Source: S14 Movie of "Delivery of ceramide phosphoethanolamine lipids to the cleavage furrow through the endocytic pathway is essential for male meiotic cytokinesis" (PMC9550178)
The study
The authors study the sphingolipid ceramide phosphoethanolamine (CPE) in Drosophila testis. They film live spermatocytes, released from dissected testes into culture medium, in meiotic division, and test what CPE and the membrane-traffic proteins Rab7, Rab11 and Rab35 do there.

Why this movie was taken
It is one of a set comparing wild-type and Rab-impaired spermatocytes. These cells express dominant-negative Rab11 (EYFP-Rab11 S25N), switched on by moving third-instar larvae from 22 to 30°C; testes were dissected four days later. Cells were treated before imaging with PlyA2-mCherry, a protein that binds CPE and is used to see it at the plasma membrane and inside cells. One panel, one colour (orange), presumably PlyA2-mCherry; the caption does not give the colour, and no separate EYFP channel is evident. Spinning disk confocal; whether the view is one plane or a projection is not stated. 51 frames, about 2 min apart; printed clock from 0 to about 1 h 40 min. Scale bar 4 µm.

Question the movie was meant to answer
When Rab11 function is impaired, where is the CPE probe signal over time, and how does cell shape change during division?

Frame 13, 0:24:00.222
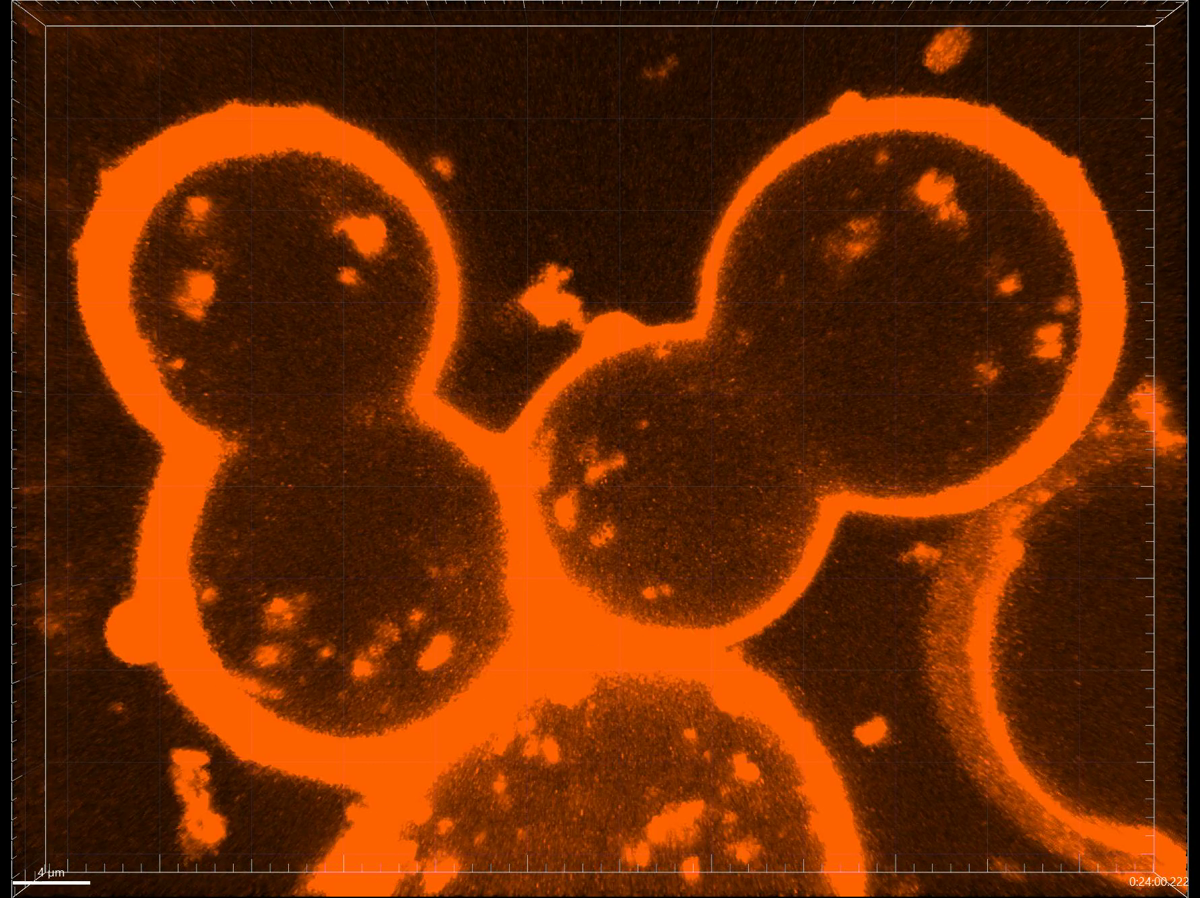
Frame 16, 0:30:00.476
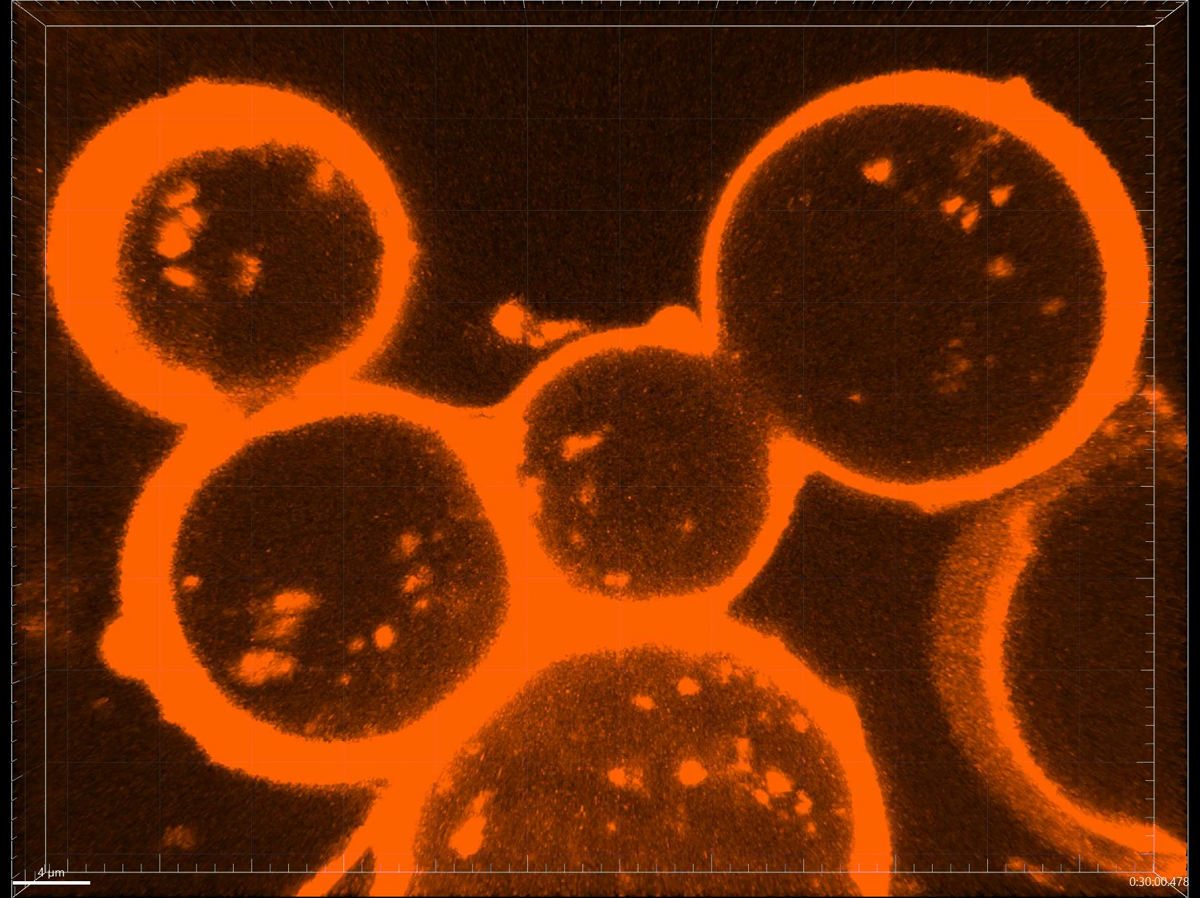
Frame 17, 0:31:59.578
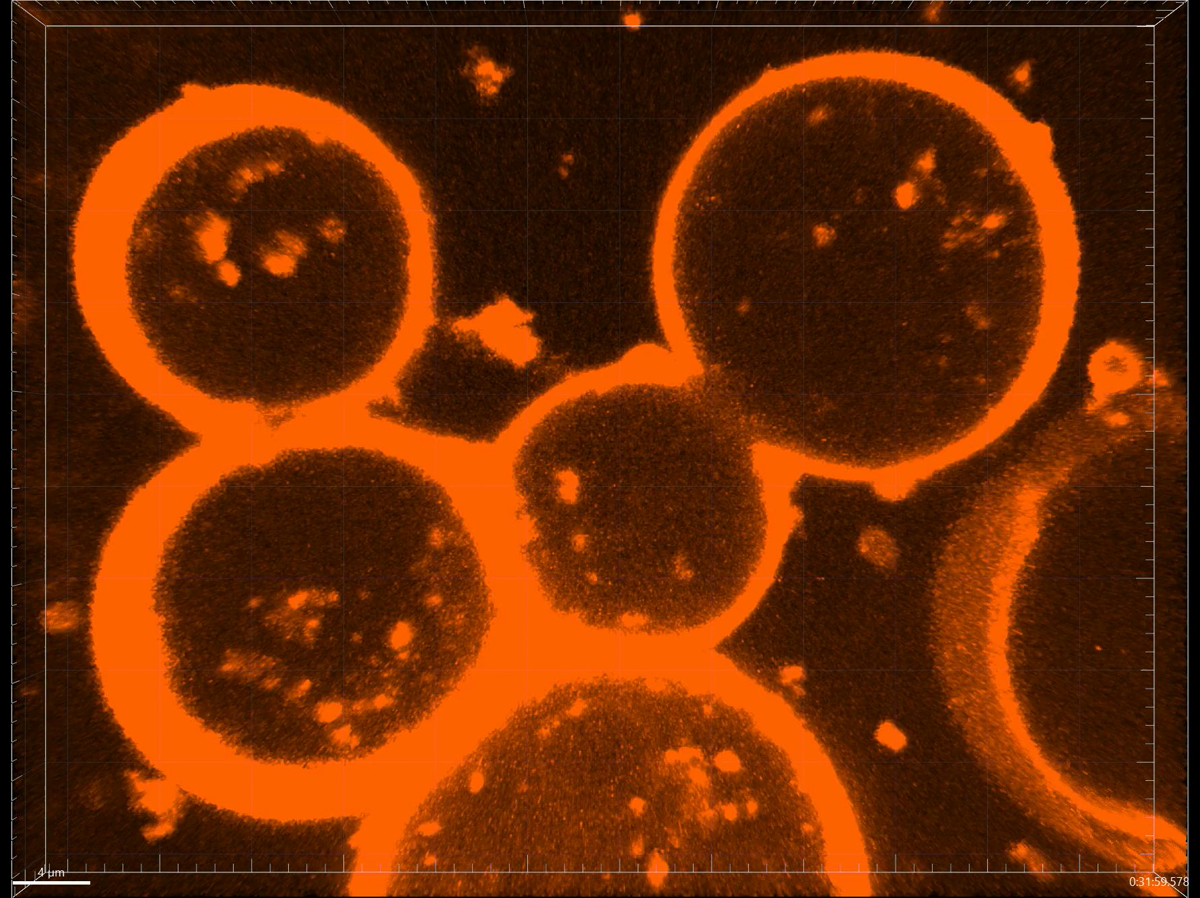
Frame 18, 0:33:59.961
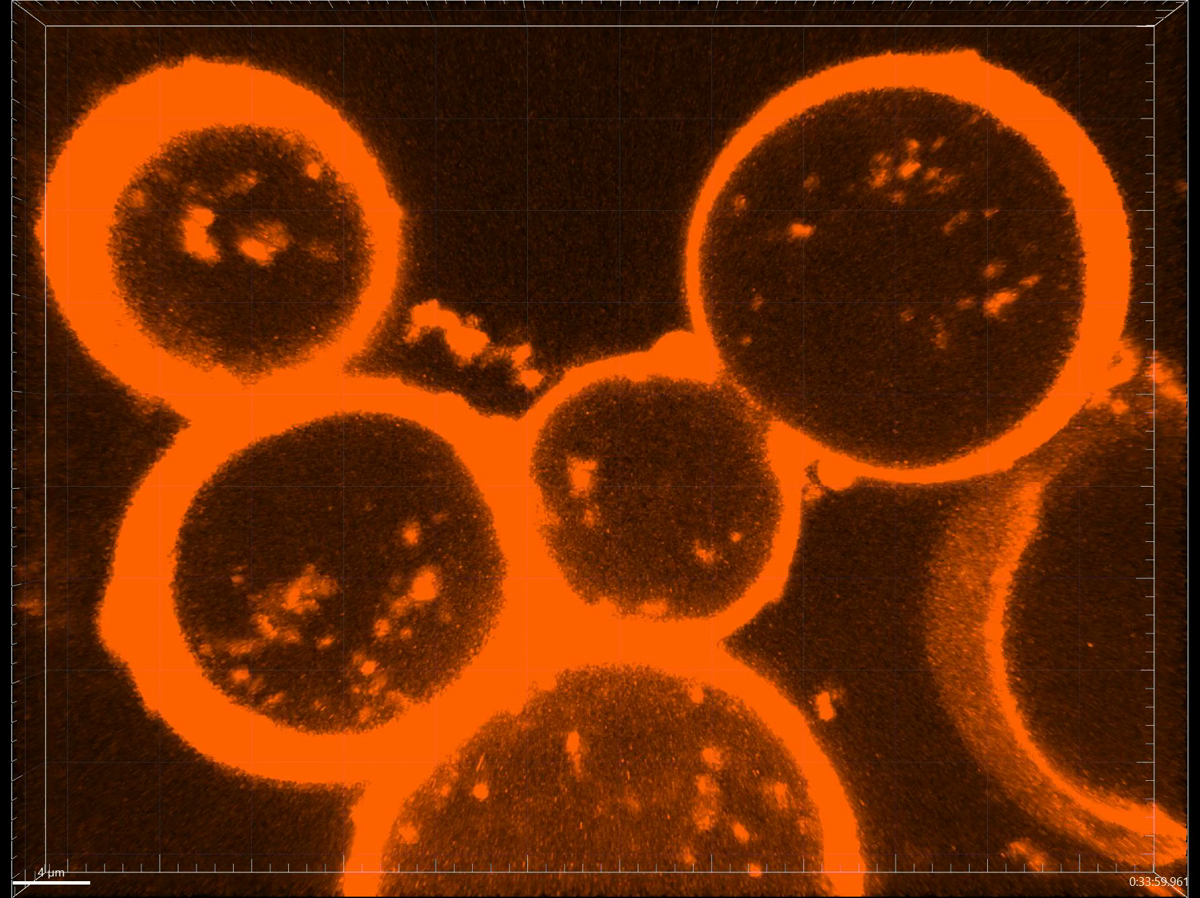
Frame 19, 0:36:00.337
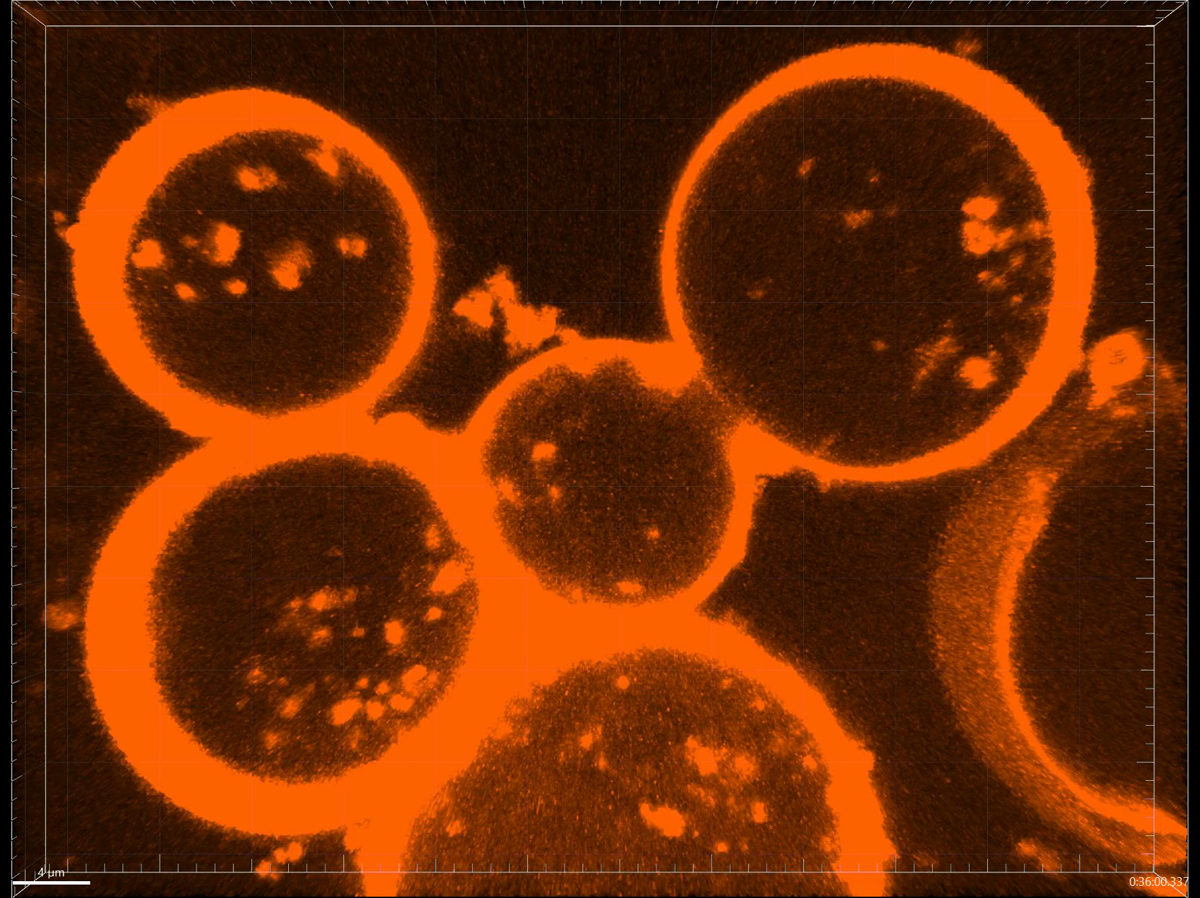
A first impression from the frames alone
Unequal lobes may be a membrane-saving shape rather than just squeezing by neighbours. The right lobes are about equal at 18 min, then become about 20 and 12-13 µm wide while the bridge is open. Treated as spheres, these lobes need roughly 15% more surface than one merged sphere of the same volume, whereas two equal lobes need about 26% more. A cell short of new membrane could therefore furrow deeply more cheaply by sending cytoplasm to one side. The left cell weakens the simple squeezing explanation: its daughter pressed against neighbours is the larger one (about 17 against 14.5 µm at 32 min). It is known that the smaller of two connected lobes under equal tension has higher pressure, so asymmetry can amplify itself. A membrane-limited origin is a guess, and the left sizes are affected by tilt.

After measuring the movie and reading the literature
Failing cell divisions become lopsided before collapsing
In four of five failing divisions of fly sperm-precursor cells with impaired Rab11 or Rab35, the two halves were clearly unequal before they fused back, and in one of them equal halves were seen to drift apart, which fits the known rule that the smaller of two connected bubbles empties into the larger better than it fits a way of saving membrane.

In this movie two Rab11-impaired spermatocytes furrow deeply, stay constricted for tens of minutes, then fuse back. What the movie cannot show is tension, pressure or true 3D surface, so any cause remains inferred.

The observation holds. The right cell starts with equal lobes (17.4 and 17.8 µm at 18 min) and drifts to 13.4 and 20.7 µm by 28 min and about 12.3 and 20.1 µm at 50 min. Summed volume stays within about 10% of the start, so the small lobe is mostly real. The left cell is also unequal, with the lobe against neighbours larger, but stays steady for over 30 min. In the Rab35 movie two of three cells are strongly unequal before regression, though both already were when first measurable; the third stays nearly equal and regresses too. So inequality precedes failure in four of five cells, progressive divergence was followed in one, and inequality is not required. One measurable wild-type pair is near equal in four of five frames, with ratio 1.19 in the fifth; a second looks equal by eye. The rab7, EYFP-Rab7 and EYFP-Rab11 movies look roughly equal by eye but could not be measured.

The membrane-saving reading is not supported. Its geometry is right but applies to any unequal pair. In the right cell, inequality begins with area 10-15% above a sphere, and area then rises to about 20%, so it started before any ceiling. One Rab35 cell reaches 26% above a sphere with nearly equal lobes and still fails. Exocyst-mutant spermatocytes, whose area grew only 1-2%, barely furrow. In its favour, neither Rab11 cell passed about 20%, but that figure largely follows from the lobe sizes.

The best reading, at about 65%, is the familiar two-bubble instability: through an open bridge the smaller lobe empties into the larger, as stated for dividing fly cells in PMC9928585. Against it, the left cell is stable while unequal. Neighbours may choose the side.

The source paper reports regression and cites this movie; I found nothing on lobe size or surface. S9 Fig shows this experiment but plots endosome fractions, and S8 Fig counts nuclei. What is left as new is small: unequal lobes before regression in four of five cells. The next test is 3D lobe volume and bridge width in many cells, asking whether width predicts divergence.

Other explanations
A. Membrane-saving shape (the finding). The decisive test, 3D surface in many cells with graded membrane supply, cannot be run here.
Against:
- in the right Rab11 cell asymmetry starts at 20-26 min with area about 1.10-1.15 of a sphere, and area goes on rising to about 1.20;
- the milder left cell ends at the same 1.19;
- Rab35 cell A (1 of 3) reaches 1.26 of a sphere (1.21 of starting area) with nearly equal lobes, and still regresses;
- exocyst-mutant spermatocytes with measured area growth of only 1.3-2.0% fail almost at once with hardly any furrow.
For: neither Rab11 cell (0 of 2) exceeded about 1.20 of an equal-volume sphere, which a ceiling would also give; and once the neck is nearly shut the ratio follows from lobe sizes, so it is weak evidence either way. Membrane folds are invisible. About 10%.
B. Squeezing by neighbours. For: the right small lobe is wedged among neighbours. Against: the left cell's contacted lobe is the larger; wild-type lobes look equal in a crowded cyst. May choose the side. About 12% as main cause.
C. Off-centre furrow or cortex polarity. Against for the right Rab11 cell, which starts equal; open for Rab35 B and C, already unequal when first measured. About 9%.
D. Tilt or focus. Affects the left cell and single-frame dips; volume conservation argues against it as main cause in the right cell. About 4%.

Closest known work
PMC9928585 (passages opened), nearest for mechanism: fly sensory organ precursors; states that the smaller daughter would collapse into the larger by Laplace's law and that this can cause cytokinesis failure, citing Sedzinski 2011 (Nature; not opened); models stability as least early in constriction. Different cell, normally asymmetric.
PMC4631508 (passages opened), nearest for cell and membrane question: spermatocyte volume constant, area +26.1% in wild type, +1.3% and +2.0% in exocyst mutants that fail almost immediately. The passages read do not report unequal lobes.
PMC9550178 (source): regression only.
PMC8885824 (abstract only): size difference grows during cytokinesis in C. elegans Q neuroblasts.
Left as new: unequal lobes before regression in 4 of 5 Rab11- or Rab35-impaired spermatocytes.

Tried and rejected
S12 daughters: watershed merged neighbours and hand-seeded circles gave 9.2-17.3 µm with visible misfits, so S12 neither supports nor contradicts. S13: one lobe of the left pair always had fit quality 0.20 or less, with misfits of 11.2 and 14.2 µm in two frames, and the right pair was poorly fitted, so only the top pair is used, including its 17.1/20.4 frame. Inner-rim volumes of the left Rab11 cell lose volume. Rab35 fits with 0.63-0.75 of parent volume were set aside as misfits.

